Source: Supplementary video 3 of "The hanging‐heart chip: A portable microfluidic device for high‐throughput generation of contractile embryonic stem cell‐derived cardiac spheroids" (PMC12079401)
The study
The authors build a pump-free, pipette-loaded chip with a channel over 50 through-holes, each 2 mm wide, from which droplets of medium hang. They test it for culturing mouse embryonic stem (ES) cells, differentiating them towards heart muscle, and testing drugs.

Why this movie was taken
It follows the first two days after D3 mouse ES cells, in differentiation medium without LIF, are loaded as a suspension. No drug is mentioned for this movie. The loading density is not stated; the paper uses 3, 6 or 9 × 10^4 cells/mL. It is a single greyscale panel, apparently transmitted light, with no fluorescent marker described. The large round areas are the through-holes with their hanging droplets; several are in view, some cut by the frame edge. The small dark specks in the first frame are presumably the loaded cells. The printed clock is read as h:min:s and runs from 00:00:00 to 44:30:00 (caption: 0–48 h), about 30 min per frame judging from the frame count. Scale bar 500 µm.

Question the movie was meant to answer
What happens to the loaded cells inside each droplet over about two days, and how similar are the droplets to one another?

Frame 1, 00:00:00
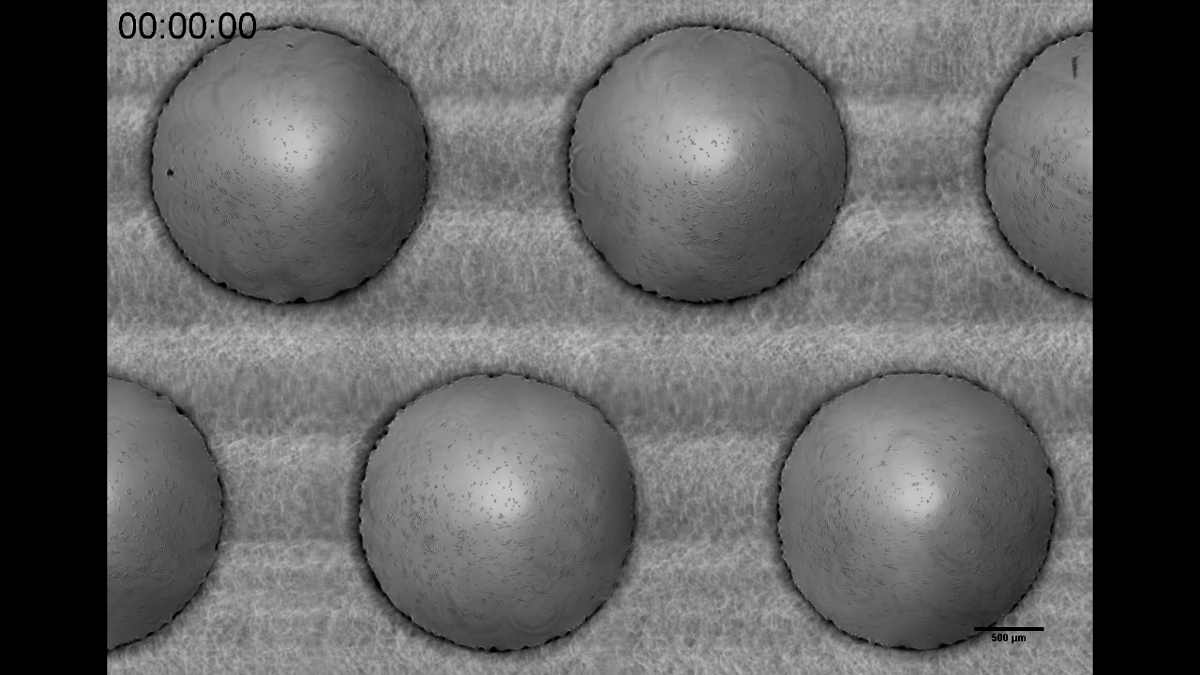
Each hanging droplet is a small culture in which mouse ES cells have no solid surface to grip, so their main option for attachment is one another. Gravity carries suspended cells to the curved air-liquid interface at the bottom of the drop, and the slope of that interface funnels them toward its lowest point. In other ES cultures, cells brought together this way bind through E-cadherin, compact and proliferate into an embryoid body. Without LIF, which supports self-renewal through STAT3, such aggregates begin to leave naive pluripotency and can later form germ-layer derivatives, including heart muscle. The movie tests the first step: whether each droplet gathers its cells into one aggregate, and whether neighbouring droplets do so alike, despite sharing a channel above.

At loading, the cells are still a dispersed population. Each fully visible droplet holds roughly 340-410 countable specks of about single-cell size spread over much of its area, and none has a central mass. Some cells already lie in loose patches, visible in the close-up, which could be chance crowding, incomplete dissociation or early contact; one frame cannot separate these. In the paper's own loading video, cells settle for 20 minutes and are then washed before incubation, so many have probably already reached the interface. The droplets look broadly similar, though unevenly seeded within each, and transmitted light cannot report viability or cell identity.

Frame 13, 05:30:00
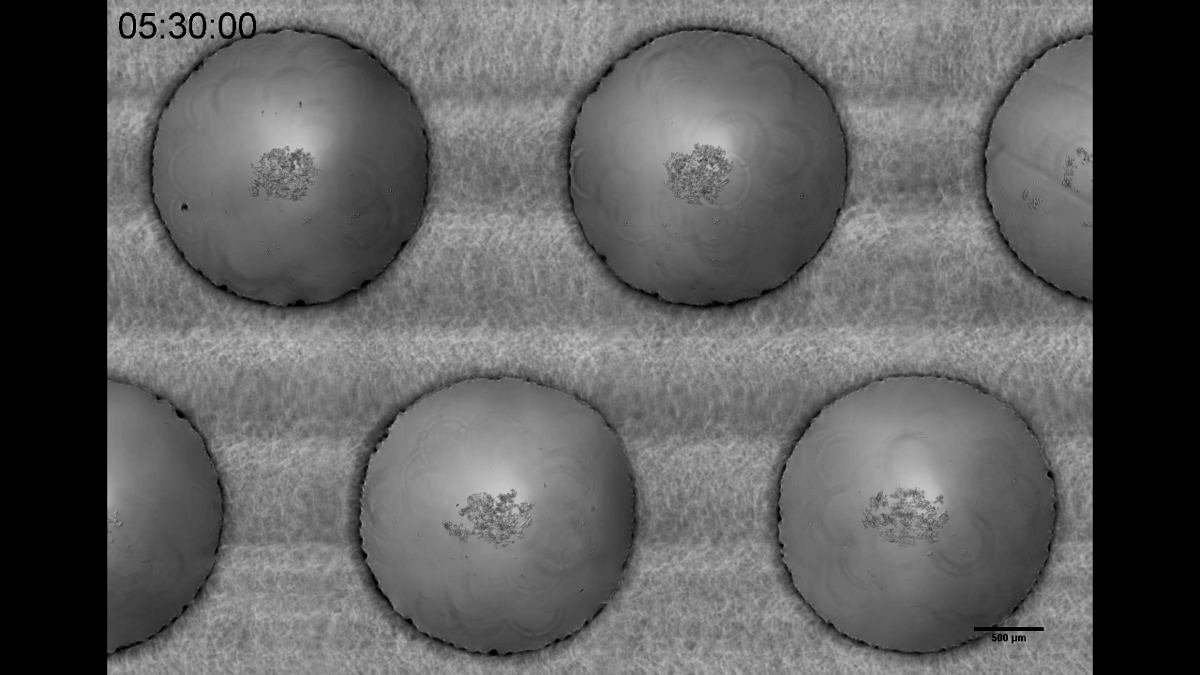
The cells have gone from a scattered suspension to one loose central aggregate in each of the four fully visible droplets, in two phases. Gathering came first and fast: most cells had moved inward by 1:30, and by 2:30 each droplet had a central patch with a few stragglers. Cells covered hundreds of micrometres in parallel across droplets, too fast for typical crawling and with no solid to crawl on, so gravity along the curved interface probably did most of this.

A slower phase followed, as neighbouring cells drew into dark clumps separated by gaps. That texture suggests cell-cell adhesion is starting, probably through E-cadherin, but the ragged outlines show little compaction yet. Division is unlikely to explain much in 5.5 h.

The droplets share timing but not shape: the upper two aggregates are rounder, roughly 0.5 mm across, while the lower two are wider and more irregular, about 0.6 by 0.4 mm. The partly visible upper droplet still holds separate groups, and two small patches of cells there drift outward by 0.1-0.2 mm after about 3:30, against the funnel, so liquid flow or a sticky spot on the interface can override gravity.

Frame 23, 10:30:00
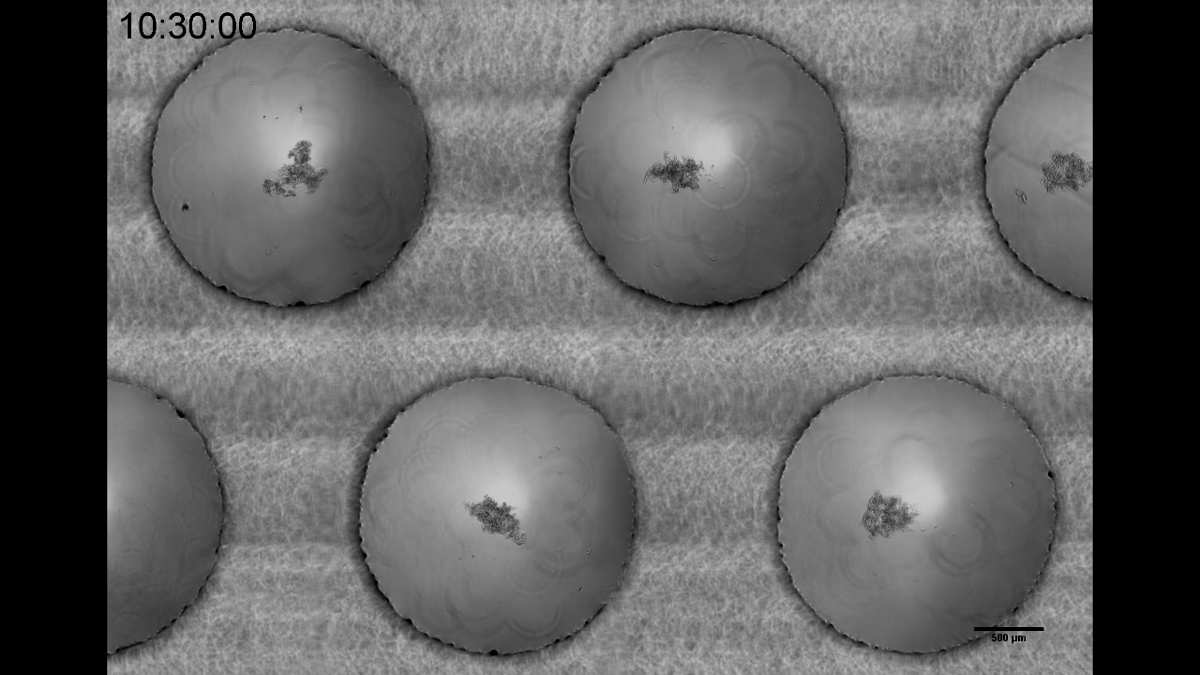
The cells are now pulling on one another and changing from a loose, nearly flat patch into a cohesive clump. From about 6:30 the patches broke into strands and clusters around open gaps, which closed by 8:00 in the upper middle droplet and by 9:00-9:30 in most of the others. The masses became darker while their area fell gradually, to about half of its 5:30 value by 10:30 in three droplets and about 70% in the upper left. Gravity alone should pack cells evenly rather than open holes, so this pattern suggests contacts, probably E-cadherin with actomyosin tension, drawing cells together and piling them into several layers. E-cadherin and actin drive the same aggregation and compaction steps in mammary cell spheroids (PMC6361217). Shrinkage and darkening fit compaction better than growth, although cell loss or division cannot be excluded.

The masses also shift and turn between frames, notably in the upper middle droplet, as if many cells now move as one body.

Timing is similar, but the upper left aggregate lags with three open arms, so its earlier roundness did not predict compaction. In the partly visible upper droplet, a dense mass appears by 9:30, by fusion or drift into view, with a small group still separate. None is yet a smooth sphere.

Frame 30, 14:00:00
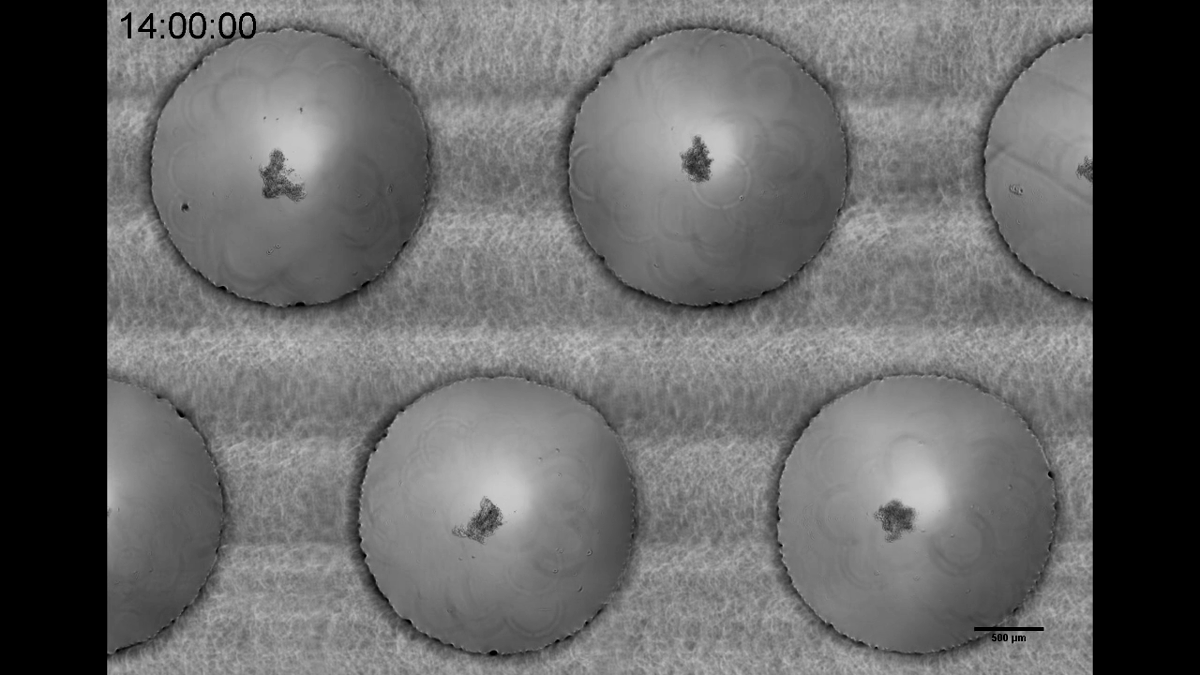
The aggregates are still compacting, but more slowly, and they now behave like soft solids. In the upper middle droplet, a broad mass about 0.4 mm across has become a dense body roughly 0.2 by 0.35 mm, and the lower right one has pulled in to about 0.3 mm. Tightening cell-cell contacts and cortical tension probably drive this, although tilting could also reduce the projected area.

Whole aggregates turn and drift between frames while largely keeping their lobes, so most contacts hold under that motion. They do not all hold: between 11:00 and 12:00, sprays of single cells trail beside the displaced bodies in the upper left and both lower droplets, and are mostly gone by 13:00, so surface cells are still loosely bound. Flow or small disturbances in the drop probably move the bodies, rather than coordinated cell migration.

The upper left aggregate remains branched, but its arms have shortened and thickened, as expected if tension is slowly drawing them in. The lower middle one keeps a loose tail.

In the cut-off upper droplet, the main mass repeatedly leaves and re-enters view, so drift could explain its earlier appearance. A small group there stays separate and nearly stationary while its cells pack into a tighter cluster, perhaps held at the drop surface, so gathering there is incomplete.

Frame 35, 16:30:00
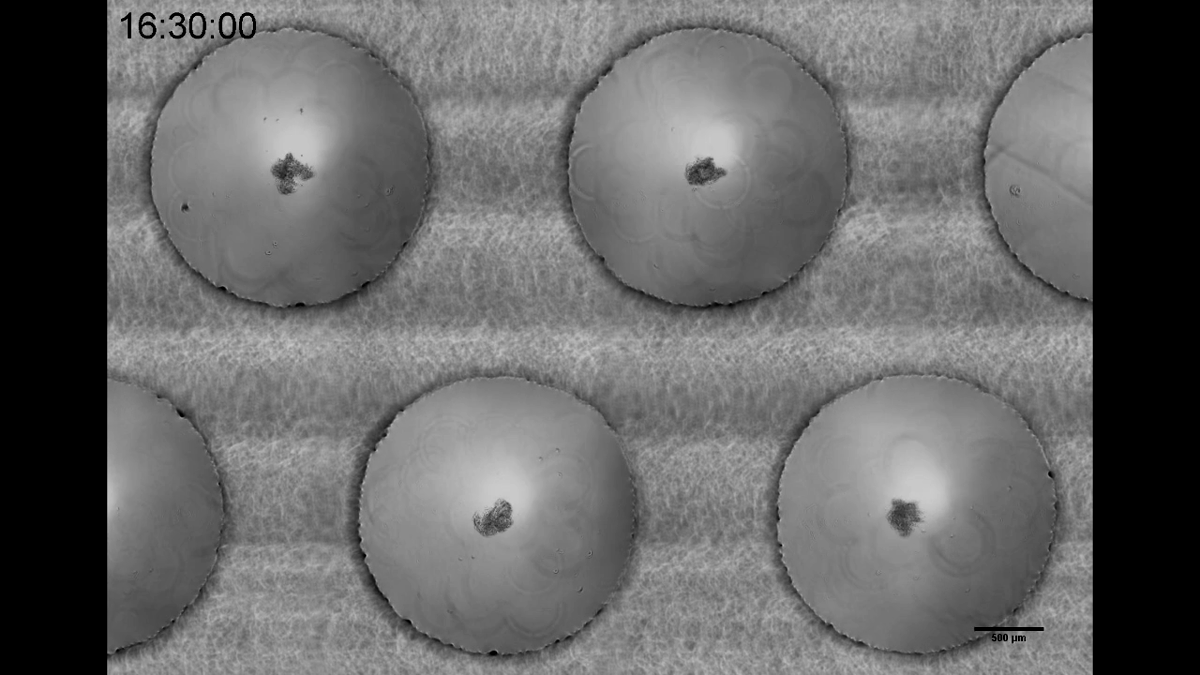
The aggregates are smoothing their outlines while still drawing in: over 2.5 h their projected areas fall by roughly 10-25%, most in the upper left droplet. Adhesion and cortical tension are therefore probably still tightening the bodies, although tilting and softer focus could add to the apparent loss. In the lower middle one, the loose tail swings about, curls against the body by 16:00 and lies folded alongside it at 16:30. Passive motion probably brought the tail into contact; whether new adhesions hold it there cannot yet be told.

The upper left aggregate keeps its lobes while turning, although they are stubbier. Their persistence suggests that tissue surface tension, which favours rounding, is working slowly against cells that must trade neighbours to move. The upper middle body mostly rotates, its long axis turning roughly a quarter turn by 15:00. The lower right one pulls in its edges, from about 0.28 to 0.25 mm.

ES cells have probably begun dividing, but no aggregate visibly enlarges. In the cut-off droplet, the main mass leaves view while the small group stays put, still unrecruited.

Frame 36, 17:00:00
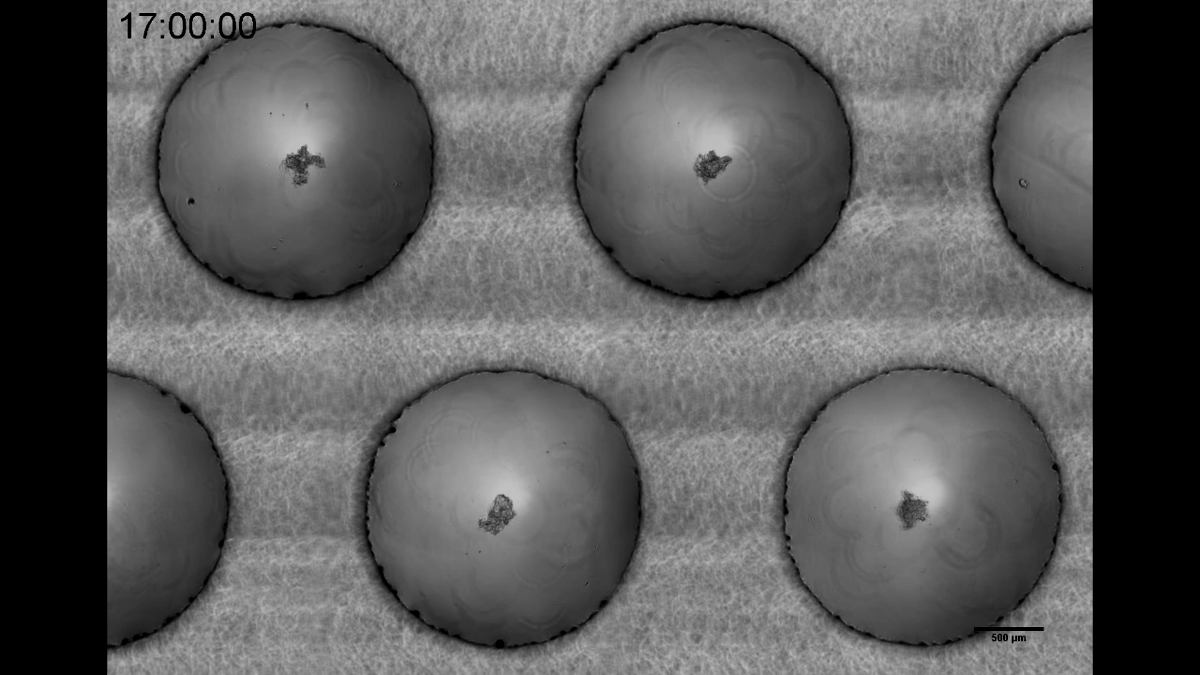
The aggregates hold together as cohesive bodies through a sudden change in the drops that hold them. Every droplet darkens toward its rim within half an hour while the chip surface between them keeps its brightness, and the whole field shifts by about 60 µm. In the paper's medium-exchange video, drops darken at their margins in the same way when medium is pipetted in, so medium was probably added here and the drops now bulge more steeply; the addition itself is not shown and refocusing may contribute. The bodies look grainier and more ragged at once, which is therefore poor evidence that contacts loosened. No clear compaction or growth is seen.

The sharper outlines show how far the tissue still is from a sphere. The upper left aggregate is a cross with short arms around a denser centre, so surface tension has not yet drawn those arms in. The lower middle one shows a ragged lobe projecting from its lower end, where the tail lay folded, so adhesion and cell mixing there are incomplete.

In the cut-off droplet, the small group keeps its place relative to the droplet edge, still unrecruited, and the main mass remains out of view.

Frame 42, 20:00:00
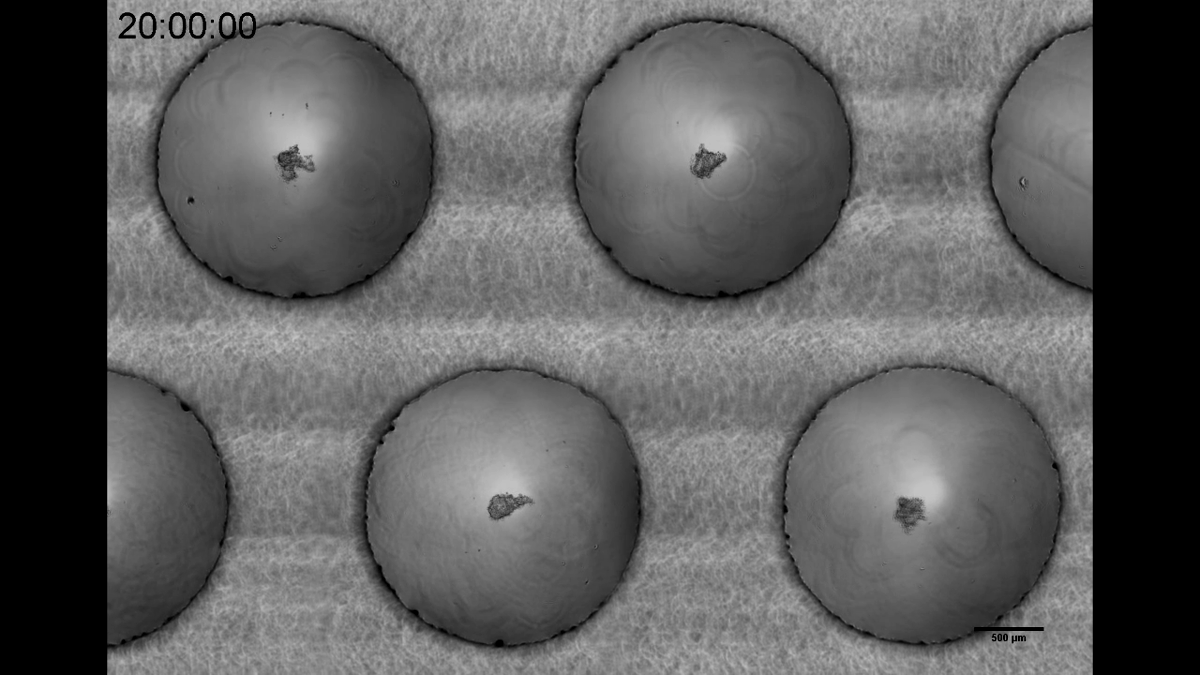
The aggregates are slowly remodelling as cohesive bodies, with local rounding but little overall shrinkage. In the upper left droplet, the cross is becoming a thicker body with two stubby arms. Its other projections have been drawn in or turned out of view, while the body rocks back and forth between frames. Tension at the tissue surface probably pulls cells from the arms into the centre, but they must exchange neighbours while staying attached, which makes this slow.

The lower middle aggregate turns between 17:00 and 18:00, then holds its direction. Its main body has a smoother edge, but a tapering tail persists and total length stays near 0.35 mm, so the tail is attached but not absorbed. The upper middle and lower right aggregates change little.

Cells have had time to divide, yet no aggregate clearly enlarges; compaction, cell loss or growth in depth could hide proliferation. In the cut-off droplet, the small cell group remains in place as one tight cluster. Its immobility suggests that it is stuck, and whether its cells are alive cannot be told.

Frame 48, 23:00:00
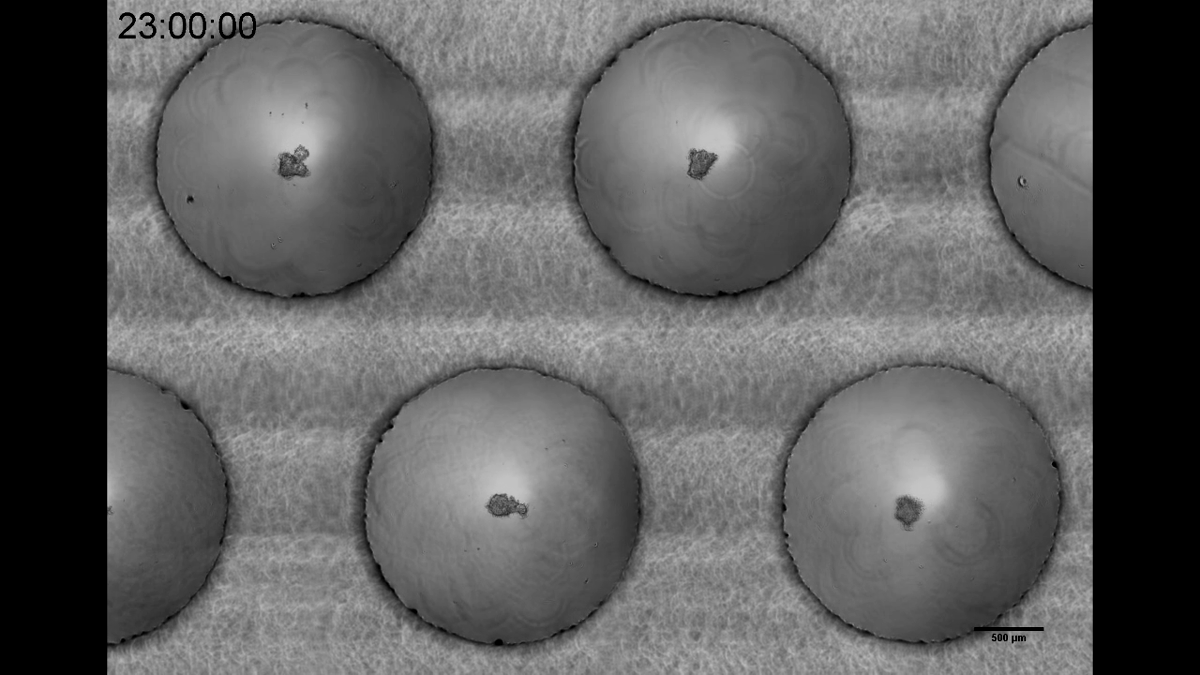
The aggregates are rounding again, and their thin arms are now balling up locally while still attached. In the upper left droplet, the body turns most abruptly between 21:30 and 22:00, carrying its arms with it. The thinner arm then curls into a pale knob on a short neck, while the lower lobe persists as a blunt projection beside it on a core about 0.2 mm across. The lower middle aggregate does much the same: its tapering tail thickens into small rounded lobes, and its length falls slightly to a little over 0.3 mm. Cells in a thin arm probably reduce their exposed surface fastest by clustering with near neighbours, whereas merging with the core needs rearrangement through the neck.

The upper middle body becomes smoother. The lower right one is rounder but keeps a small pale nub at its lower edge. None visibly grows. Most bodies also let through more light than at 17:00, which fits tighter packing that scatters less, some cell loss or a change of focus.

In the cut-off upper droplet, the small group now looks ring-like with a bright centre. It can be followed back without a break to loaded cells, so it is probably a tiny aggregate that bends light, stranded about 0.75 mm from the drop's centre. Similar small satellites form beside the main embryoid body in some drops of another hanging-drop chip (PMC6272923).

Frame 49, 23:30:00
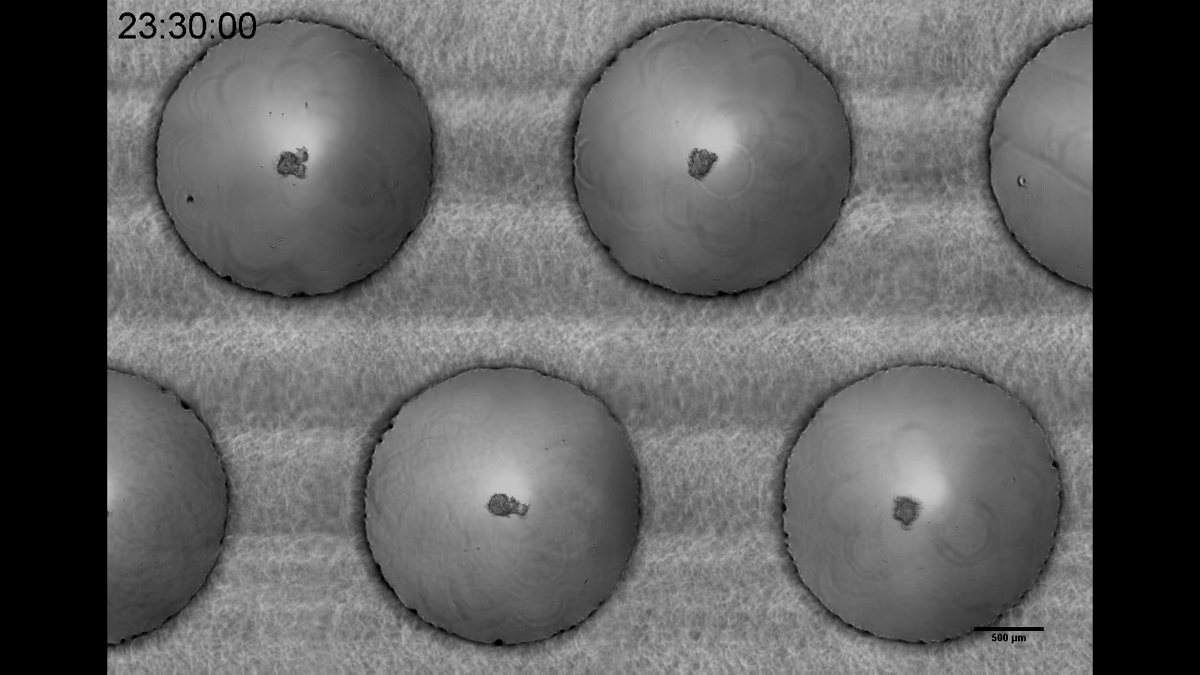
The aggregates hold their form over this half hour, with no clear new fusion, compaction or growth, which fits rounding that now takes hours because cells must exchange neighbours without letting go. The lower right aggregate drifts slightly as one body, about 0.2 mm across, and carries its small lower nub with it, so the nub is attached rather than merely lying alongside. That nub is paler than the core, probably because it is thinner or more loosely packed, and a grainy fringe surrounds the body. The cells at its surface may therefore be less tightly bound than those inside.

The lower middle aggregate keeps its lobed tail. In the upper left one, the knob sits a little closer to the core, and the upper middle outline is slightly rounder, but small turns could explain both.

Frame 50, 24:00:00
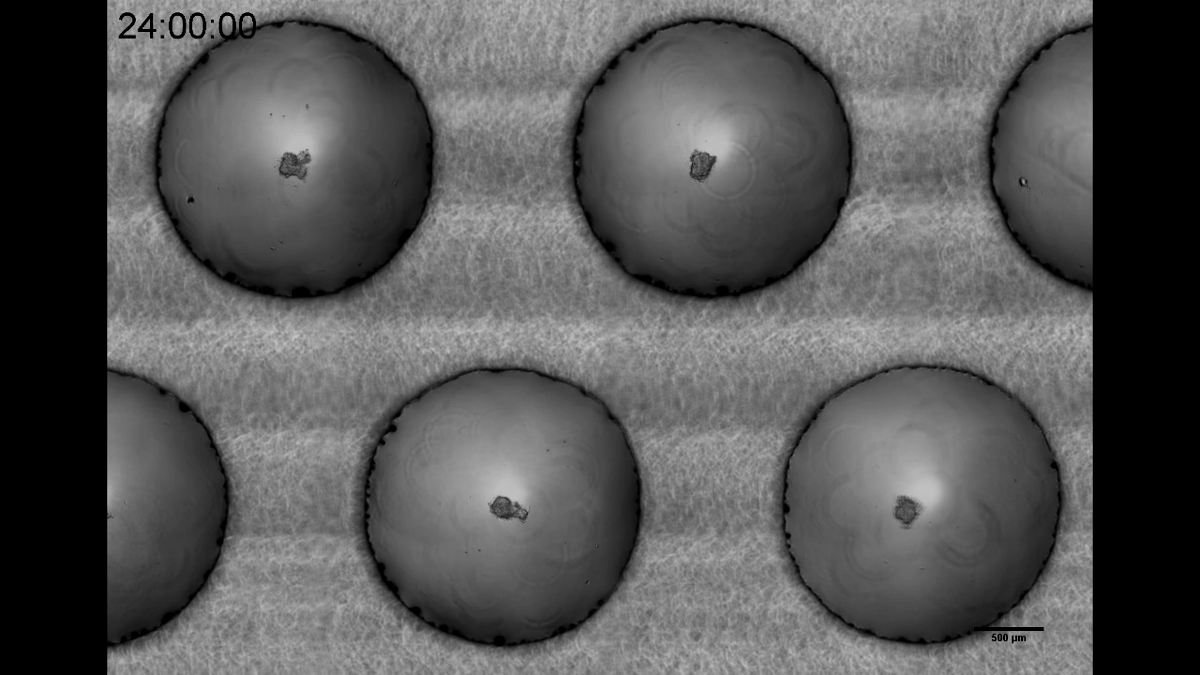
The aggregates stay intact and show no clear new compaction, fusion or growth, while the liquid around them has probably changed shape again. As at 17:00, all the droplets darken towards their rims at once, although the chip surface between them keeps its brightness and texture, so a dimmer lamp is unlikely. More strongly curved drop surfaces would bend more light away near the edge, as the paper's medium-exchange video shows when medium is pipetted in. Added or redistributed medium is therefore the likeliest cause, but a focus change could contribute and the event itself is not shown.

The lower middle aggregate turns slightly and carries its lobed tail with it, so that attachment holds. The upper left one keeps its knob and the lower right one its nub. The upper middle body looks squarer with a small corner projecting, probably because it turned. Any disturbance was therefore too gentle to break cell contacts or dislodge the aggregates from the droplet centres.

